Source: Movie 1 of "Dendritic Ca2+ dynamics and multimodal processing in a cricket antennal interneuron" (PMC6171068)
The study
The authors image calcium in, and record from, DBNi1-2, a single large descending brain neuron of adult crickets (Gryllus bimaculatus) that responds to antennal touch, strain at the antennal base, and light. The brain is exposed in the head and antennal motor nerves are cut.

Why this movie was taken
To compare calcium signals in one neuron across three kinds of stimulus. The neuron was filled through a microelectrode with the calcium indicator Oregon Green 488 BAPTA-1 and viewed by epifluorescence. Left: raw signal (grey). Right: ΔF/F, in colour with a colour scale at the right edge. Centre: merge. Labels name the stimuli, each 10 ms: flagellum (cyan, electrical, wire electrodes), base (magenta, pin touching the antennal base), visual (yellow, LED). A circle marks the stimulus; in the companion movie, closed means being given and open means last given, probably also here. The first sequence was recorded with a 10x lens at 50 Hz and gives the stimuli in turn; title cards introduce sequences. Playback is real time; clock in seconds. Scale bar length is not stated. The imaged field includes fingerlike dendrites, their junction region and part of an anterior dendrite.

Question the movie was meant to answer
Does calcium in the neuron change after each type of stimulus, and if so where, how strongly and for how long?

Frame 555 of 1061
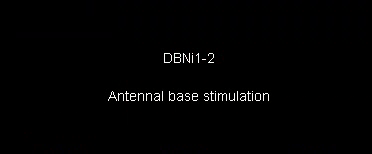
DBNi1-2 is a single large brain neuron that gathers antennal touch, strain at the antennal base and light through its dendrites, and sends the result down its axon as spikes toward the body's motor centres. In insects generally, the antennal base carries hair plates, campaniform sensilla and chordotonal organs that sense joint position and cuticle strain, and their afferents are mostly cholinergic. A 10 ms pin touch should therefore send a brief, synchronous volley into the brain, reaching DBNi1-2 directly or through interneurons. Calcium could then enter through voltage-gated channels opened by synaptic depolarization or by spikes spreading back, or through calcium-permeable acetylcholine receptors. Oregon Green BAPTA-1 reports calcium, not voltage, and its high affinity probably prolongs the signal.

Before this title card, DBNi1-2 has already answered all three stimuli in one 10x sequence. A flagellar shock loaded the upper fingerlike dendrites by far the most, peaking near 0.14 s and halving by about 0.9 s. Base touch then added a small, fast rise in the process just beyond the finger junction. Light added a larger rise farther along that process, beginning within about 0.1 s and peaking about 0.15 s after the flash. At higher magnification the flagellar response again centred on the upper fingers and stood at about 40% of its peak after 2.8 s.

A separate hot spot for each stimulus fits local synaptic input, while the weaker rise shared by the other branches could be spreading depolarization, spikes or out-of-focus light. The card now introduces antennal base stimulation alone.

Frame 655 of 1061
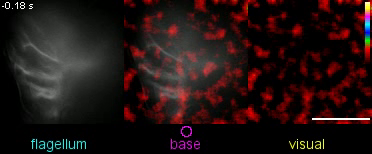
DBNi1-2 is most likely at rest here: the clock reads -0.18 s, so the base has not yet been touched, and the dendrites show no coordinated calcium rise. The small positive ΔF/F patches sit near the bottom of the scale and lie over the dark surroundings as readily as over the neuron, so they are probably noise, not local synaptic calcium events.

The indicator has filled several fingerlike dendrites, which converge on their junction; the blurred glow beyond probably comes from deeper processes. Oregon Green BAPTA-1 fluoresces appreciably at resting calcium, so brighter branches may simply be thicker, better filled or closer to focus. In neurons generally, membrane and ER pumps hold resting calcium near 100 nM or below, leaving a steep inward gradient for channels to exploit. ΔF/F cannot give that absolute level, and weak ongoing synaptic input could be hidden in this noise. The open circle at this time probably marks base as the stimulus for this run.

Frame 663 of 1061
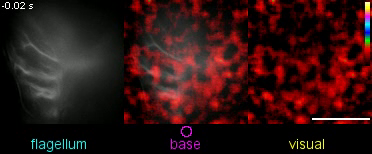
DBNi1-2 is probably starting a calcium rise, although the clock still reads -0.02 s and the circle is open. The ΔF/F patches shifted without pattern until -0.06 s. They then thicken in a single step, rising about threefold beyond the fingerlike junction and beside the lowest dendrites, while the upper fingers barely change. The average is still only about a tenth of the scale, and the raw fluorescence change is under 1%.

A lamp fluctuation should brighten all filled branches by the same fraction, and the dendrites do not shift measurably, so neither explains this uneven step well. The base touch in the earlier 10x sequence also had a slight rise just before its circle closed, in the process beyond the junction, whereas the flagellar shocks did not. The pin may therefore reach the antenna a little before the marked time, or averaging over time may let the first part of the response leak in. A spontaneous spike or synaptic burst admitting calcium across several branches remains possible. A real response should next strengthen in these same places, then decay slowly.

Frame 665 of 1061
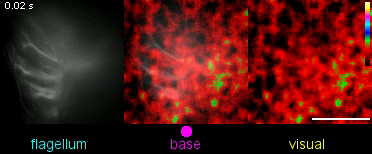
DBNi1-2 is responding to the base touch: the closed circle now marks the stimulus and ΔF/F steps up across much of the field by 0.02 s. A delay this short is plausible: mechanosensory afferents and one or two synapses could depolarize the neuron within several milliseconds, and voltage-gated channels or calcium-permeable acetylcholine receptors could then admit calcium almost at once.

The rise is broad and still low on the scale. It is about twice as large beyond the junction, over blurred deeper processes, as over the fingerlike dendrites, and the raw fluorescence there has gained about 1.5%, too little to see by eye. Single high patches do not locate the synaptic input, because ΔF/F is noisy where resting fluorescence is dim, but the average over the region does favour the deeper processes. The increase continues, in the same places, the rise that began just before 0 s. The filled branches stay in register, so pin-induced tissue movement is an unlikely cause.

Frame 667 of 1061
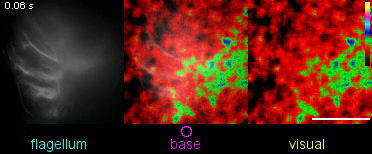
DBNi1-2 is now admitting calcium mainly in processes beyond the fingerlike junction. By 0.06 s the scattered ΔF/F spots there have strengthened and merged into one broad region, averaging about a third of the scale and reaching mid-scale at a few points, and a smaller patch has grown near the lowest dendrites. Persistence and growth in the same place are what calcium entry, unlike noise, should give.

The fingerlike dendrites rise about half as much, so calcium entry is uneven across the neuron. The upper fingers admitted a great deal of calcium after the flagellar shock, so they are not short of channels or indicator. Base afferents or their interneurons more probably synapse on the deeper processes, or depolarize them more strongly. Blurred fluorescence prevents a precise assignment.

The touch lasted only 10 ms, yet the signal is still climbing. Continued synaptic drive or a burst of spikes would add calcium faster than pumps remove it. Pin-induced movement is unlikely, because the raw dendrites stay in place while the region brightens by over 2%.

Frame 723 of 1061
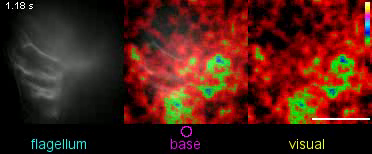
DBNi1-2 has passed its calcium peak and is clearing the ion slowly. ΔF/F beyond the fingerlike junction and near the lowest dendrites reached a plateau at about 0.14 to 0.26 s, averaging just over mid-scale, equivalent to a few percent brighter raw fluorescence. It then fell in place, and at 1.18 s the deeper processes still hold over half of their peak signal and the site beside the lowest dendrites about two thirds. The small patches left at 1.18 s are only the parts above one step of the scale, within a wider raised area. This fast rise and slow decay without dendrite movement supports calcium entry.

Net entry probably ended by about 0.2 s, as synaptic drive or spiking subsided. Membrane extrusion and ER uptake would then dominate, with the high-affinity indicator slowing the apparent recovery.

Most of the fingerlike dendrites rose less than half as much, and the upper ones are now near baseline, so the base-evoked signal stays regional. The same upper fingers responded most to the flagellar shock, which favours separate input sites over a general lack of calcium channels. A small late patch at the finger tips could be noise at a dim edge.

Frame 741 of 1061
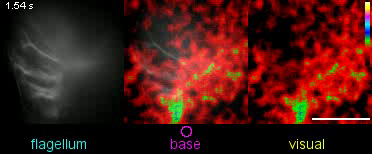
DBNi1-2 is still clearing its base-evoked calcium, and recovery is uneven. In the deeper processes beyond the fingerlike junction, the patches seen at 1.18 s break up to scattered specks by 1.54 s, but the average ΔF/F there is still about 40% of its peak, so the transient is not nearly over; most of it has dropped just below a scale step. Beside the lowest dendrites a compact signal persists at about two thirds of its peak. Its core jumps at 1.30 s and drops by 1.38 s while the site's average hardly changes, so that looks like flicker, not new calcium entry.

The slower site may include a thicker process, because a low surface-to-volume ratio slows clearance by membrane pumps; weaker pumping or stronger calcium buffering would also fit. A dim, slightly drifting baseline could add to the apparent persistence, although the dendrites have not shifted measurably. Overall, a 10 ms touch leaves a regional calcium trace lasting well over a second, though the indicator probably stretches it.

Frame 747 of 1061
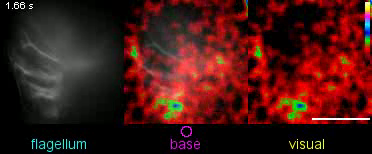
DBNi1-2 shows no new calcium event here, and its deeper processes are part-way through recovery, not at rest. The ΔF/F beyond the fingerlike junction thins out by 1.66 s, leaving a few small specks that come and go like those at the outer edge of the finger tips. The specks are noise, but the region's average is still about a third of its peak and well above the level before the touch, and its raw fluorescence is still about 1% raised while the upper fingers are back to baseline. Extrusion and ER uptake are therefore probably still removing calcium there.

The signal beside the lowest dendrites persists at about 60% of its peak, with a smaller outline and a slightly higher core. That core is too small to show renewed entry. Slow clearance from a thicker process fits the lasting average, while noise over dim resting fluorescence probably explains the changing outline.

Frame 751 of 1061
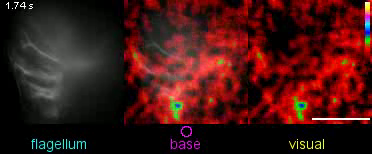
DBNi1-2 shows no new calcium response from 1.66 to 1.74 s, and no new stimulus is marked, so the neuron is still settling after the base touch. In the deeper processes beyond the fingerlike junction, average ΔF/F stays at about a third of its peak. One speck recurs in about the same place while others come and go; these are noise on a raised level that changes too little in 0.08 s to measure.

Beside the lowest dendrites, the surrounding signal shrinks slightly, but its higher core stays put without growing. It lasts across several samples, so flicker alone explains it less well. A pocket of slowly cleared calcium could hold its place like this, but so could an offset in dim resting fluorescence. Continued decay would favour calcium clearance, while a steady level would favour an offset.

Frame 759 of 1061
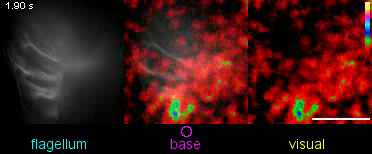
DBNi1-2 shows no clear new calcium entry between 1.74 and 1.90 s, and no new stimulus is marked. Beside the lowest dendrites, the core fades by 1.78 s, a weak one returns nearby at 1.82 s, and by 1.86 to 1.90 s the patch is broader, with a side arm. Averaged over the whole site the signal only wavers around a third of the scale, so the loss and return of the core is probably noise on a level that changes little in this short interval. That level could be residual calcium or a dim-baseline offset; weak spontaneous input cannot be excluded.

In the deeper processes beyond the fingerlike junction, a ΔF/F haze remains at about a third of its peak while the signal over the fingers and the tissue above them thins. Because this haze overlaps the region that responded most strongly, it is probably the last of the touch-evoked calcium, perhaps prolonged by the high-affinity indicator. One brighter speck there lasts only from 1.82 to 1.86 s and is noise.

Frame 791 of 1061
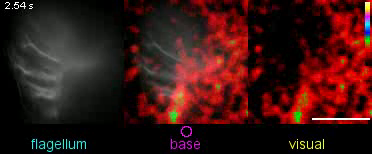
DBNi1-2 shows no new calcium response between 1.90 and 2.54 s, and its upper fingerlike dendrites are now at baseline. ΔF/F over them and the tissue above thins to almost nothing, consistent with finished clearance, although their raw fluorescence ends slightly below its starting level, which suggests some indicator bleaching.

Beside the lowest dendrites, the signal dips by about a third at 1.98 to 2.02 s and returns by 2.10 s, then continues lower. Pumps and buffers cannot easily explain that brief dip, so it is probably noise, but across the interval the site's average declines to about half of its peak, as slow clearance would give.

Beyond the junction, a low haze persists with changing specks and declines only slightly. It reaches past the region that responded most, but those flanking areas also rose after the touch, and both are now near a third of their own peak. That shared proportion fits residual calcium, blurred by deeper processes, better than a uniform baseline offset. After the flagellar shock, too, calcium was still clearly raised two seconds later.

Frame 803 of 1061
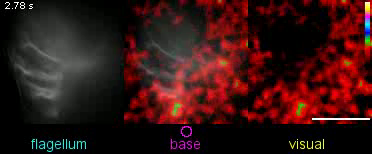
DBNi1-2 shows no clear new calcium response between 2.54 and 2.78 s, so the neuron is probably electrically quiet while it finishes clearing the touch-evoked calcium. Beyond the fingerlike junction, ΔF/F forms a brief streak at 2.62 to 2.66 s that breaks into specks by 2.70 s. A dendritic calcium event should decay in place over hundreds of milliseconds with this high-affinity indicator, so noise is likelier than a spontaneous input. The average there is just under a third of its peak and thins slightly. Low signal also lies around the lower fingers and beyond their tips, with no pattern that follows the branches.

Beside the lowest dendrites a core grows at 2.58 s, fragments, and re-forms by 2.74 s, but the site's average holds at about half of its peak. The flicker is therefore noise on a lasting local signal, which could be slowly cleared calcium, with a baseline offset as the alternative.

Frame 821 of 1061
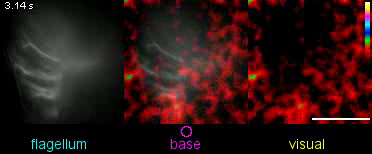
DBNi1-2 shows no new calcium response between 2.78 and 3.14 s, and no new stimulus is marked, so the neuron is approaching rest. Beyond the fingerlike junction, the low ΔF/F haze changes shape but stays continuous until 3.06 s, then is patchier by 3.14 s. Its average falls gradually to about a fifth of its peak, so the late patchiness marks noise around the lowest visible level, and the slow fall fits the last calcium being pumped out.

Beside the lowest dendrites, the core widens at 2.82 s, shrinks, is nearly lost by 3.02 to 3.06 s, and returns as a faint point at 3.14 s, while the low signal around it persists. An equally high speck appears at 3.14 s outside the finger tips, where no branch is visible, so noise alone can reach the core's level. The site's average, at about 40% of its peak, is the better guide: residual calcium or a local offset could hold it there, and its continued slow decline favours calcium.

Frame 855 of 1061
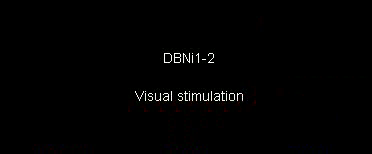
DBNi1-2 shows no new calcium response from 3.14 to 3.70 s, so the base-touch run ends with the neuron near rest. The upper fingers are at or slightly below baseline. The haze beyond their junction, down to about an eighth of its peak by 3.4 s, thickens slightly again by 3.62 to 3.70 s. Pumps and ER uptake would only lower residual calcium, so noise or baseline drift in dim tissue explains that small return, though weak spontaneous input cannot be excluded. Beside the lowest dendrites, specks multiply toward the field's edge at 3.62 s and are gone by 3.70 s, while the site's average keeps falling to about a third of its peak, as slow clearance would.

The title card now introduces visual stimulation alone, with no response visible yet. In insects generally, light signals pass through G-protein phototransduction and several synapses before reaching descending neurons, so calcium should probably rise later than after touch, as it did in the 10x sequence, where the light response began within about 0.1 s of the flash and the base response sooner. That sequence also placed the light response farther along the process beyond the junction, so a different calcium map is expected, while stray LED light could mimic an immediate rise.

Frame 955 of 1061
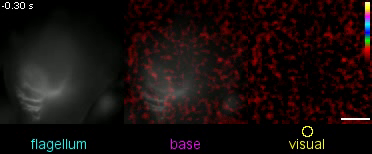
DBNi1-2 is probably at rest before the light flash: the clock reads -0.30 s, the open circle appears to mark visual as the coming stimulus, and no branch shows a coordinated calcium rise. ΔF/F specks near the bottom of the scale lie across the whole field, and are sparser over the better-filled central tissue than in the dim surroundings. Noise in weak fluorescence explains that better than synaptic calcium.

The fingerlike dendrites and their junction are still filled, but at half the magnification of the base run, as the halved scale bar shows, and the framing matches the 10x sequence. The visual response can therefore be compared directly with the light and base responses in that sequence, and with the base run only after allowing for the change in size. The haze beyond the junction and the patch beside the lowest dendrites are absent, but ΔF/F was probably re-zeroed for this run, so their loss does not prove that calcium was cleared.

The excitation light may already be partly light-adapting the photoreceptors, which could weaken their reply to a 10 ms LED flash.

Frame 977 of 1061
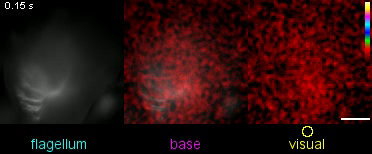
DBNi1-2 is now admitting calcium in response to the light flash. Until 0.00 s, the deeper processes beyond the fingerlike junction were the emptiest part of the ΔF/F map. They begin to fill with specks at 0.05 s, no denser than elsewhere, and by 0.15 s they carry a broad, coherent rise about twice that in the fingers. Stray LED light should have peaked while the circle was closed, so a signal growing after it opens fits calcium better.

Base touch had already produced a clear rise by 0.06 s. The later visual onset fits phototransduction plus relays through the optic lobe, and the 10x sequence showed the same lag at finer time steps. The signal is still weak, near the bottom of the scale.

The strongest region overlaps the base response but is not the same: its centre lies farther along the process from the junction, by about 0.4 of this scale bar, as it did in the 10x sequence. Visual inputs may land on a neighbouring stretch of the neuron, while spreading depolarization or spikes could open calcium channels in both stretches. Out-of-focus glow could hide separate branches.

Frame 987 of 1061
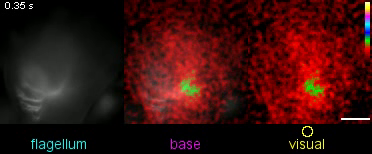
DBNi1-2 is still loading calcium well after the 10 ms flash, with the strongest rise in the deeper processes beyond the fingerlike junction. ΔF/F there strengthens by 0.20 s, forms a compact core about a third of the way up the scale by 0.30 s, and grows in place by 0.35 s. The core's sharp edge partly reflects a step in the scale, since a weaker rise surrounds it and extends away from the junction. This steady growth without visible dendrite movement strengthens the case for calcium over stray LED light.

Base touch peaked at about 0.2 s, and in the 10x sequence light itself had peaked by about 0.15 s, so the slow climb belongs to this run and is not a fixed limit of the visual pathway. Here the visual drive probably lasts longer or arrives more spread out, from slow photoreceptor and interneuron activity or from a longer spike burst, adding calcium faster than pumps remove it, while the indicator sums successive entries.

The fingers rise about a third as much as the core region, and the site beside the lowest dendrites rises no more than they do, without the distinct patch seen after touch. That may mark a modality difference, but this site is small at the lower magnification.

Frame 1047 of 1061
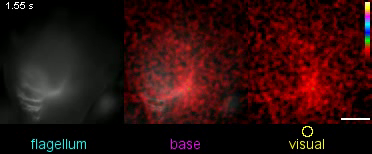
DBNi1-2 completes its light-evoked rise and clears about half of it in this interval. Entry outpaces removal until 0.55 to 0.60 s, when the processes beyond the fingerlike junction reach nearly mid-scale, about 3.5% brighter in raw fluorescence, and a weaker rise extends away from the junction. By 0.75 s removal is winning; the signal then shrinks toward its strongest point, and the haze left at 1.55 s still averages nearly half of the peak. The shrinking outline reflects decay everywhere, with the edges dropping below a scale step first, rather than calcium retreating inward.

The later peak than after base touch fits prolonged or spread-out visual drive in this run. Pumps, ER uptake and slow calcium release from the indicator could shape the decline. The site beside the lowest dendrites rises only about a fifth as much as the core. In the 10x sequence, touch and light raised that site by similar small amounts, although light raised the main region more than twice as far. The site therefore follows both stimuli but takes a larger share of the touch response. The light core also stays farther from the junction than the touch core, so neighbouring but distinct inputs fit better than one shared spike-driven map.

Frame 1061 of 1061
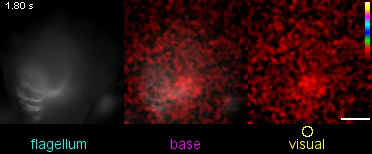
DBNi1-2 is still clearing its light-evoked calcium, slowly, and the recording ends before recovery is complete. Beyond the fingerlike junction, the last small points above the lowest scale step persist to 1.65 s and are gone by 1.75 s. The weaker rise leading away from the junction breaks up over the same interval, leaving a compact ΔF/F patch that hardly changes by 1.80 s. Although faint on this scale, it still averages about 40% of the peak.

Because this remnant sits where the response was strongest and stands out from the surrounding specks, it is probably residual calcium rather than a general baseline offset. Pump extrusion, ER uptake and slow unbinding from the high-affinity indicator could all give such a tail, and weak lingering visual drive cannot be excluded.

A 10 ms touch or flash thus loads calcium for well over a second into neighbouring, overlapping stretches of the process beyond the junction, with light acting later and its centre farther out, while the flagellar shock loaded mainly the upper fingers. Separate centres favour separate synaptic inputs, but calcium alone cannot exclude a spike-driven part in what they share.

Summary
DBNi1-2 gathers antennal and visual input on its dendrites, and depolarization or receptor opening admits calcium that pumps and stores then clear. In the opening 10x sequence it answered all three stimuli at different sites: a flagellar shock loaded mainly the upper fingerlike dendrites, base touch the process just beyond the finger junction, and light a stretch farther along that process. Alone, the flagellar shock peaked in the upper fingers at about 0.16 to 0.20 s and stood at about 40% of peak at 2.8 s.

Base touch alone raised calcium by 0.06 s beyond the junction and beside the lowest dendrites, peaked at about 0.2 s, and left over half of the peak at 1.18 s and about a third at 1.7 s. The later haze and lower patch flicker with noise, but their averages decline up to about 3.4 s, so much of them is probably residual calcium.

Light alone raised calcium coherently by 0.15 s, peaked at 0.55 to 0.60 s, and left about 40% near 1.8 s. Its run has half the magnification of the base run. The high-affinity indicator probably lengthened all decays.

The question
Yes, calcium rose after each stimulus, in overlapping regions with separate centres. In the 10x sequence, on one scale, the peak site rose by about 0.67 of the scale after the flagellar shock (upper fingers), 0.15 after touch (just beyond the junction) and 0.33 after light (farther along). That is roughly 16, 2 and 6% in displayed raw brightness. The touch and light centres lie about 0.4 of that run's scale bar apart. Touch rose within about 0.04 s and light within about 0.1 s.

The single runs (frames 393-553, 655-849, 955-1061) repeat these maps. All signals outlasted the 10 ms stimulus by a second or more. The colour scale carries no numbers and appears to span very different ranges in the single runs, so their mid-scale values cannot be ranked against each other. The ranking rests on one sequence, in which touch and light followed earlier stimuli, and blur prevents assigning calcium to single branches.

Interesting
1. The upper fingers responded most to the flagellum and little to touch or light, so they do not lack calcium channels or usable indicator; inputs probably land on different dendrites. The companion movie, where three flagellar positions light three separate spots, supports a local input map. Fairly sure of the maps, less of the cause. In cricket cercal giant interneurons, dendritic calcium rose with single spikes but not with subthreshold synaptic potentials [PMC11106180], so local spikes could contribute. Test: evoke spikes in DBNi1-2 by current injection without sensory input, and map calcium with two-photon imaging.

2. The site beside the lowest dendrites rose after touch and, in the 10x sequence, by a similar small amount after light, but took a larger share of the touch response. It also cleared more slowly than the main site. It may include a base-specific input or a thicker, slower-clearing process; baseline drift may add to it. Low to moderate confidence. Test: interleaved repeats at one magnification, with unstimulated trials and labelled base afferents.

3. Light-evoked calcium peaked about 0.15 s after the flash in the 10x sequence but at 0.55 to 0.60 s alone. The drive may vary with light adaptation, preceding antennal input or spike burst length; averaging in the slower recording could also contribute. Fairly sure of the difference, not its cause. Test: record spikes and synaptic potentials during imaging, vary flash length and the preceding stimulus, and repeat with a low-affinity indicator.

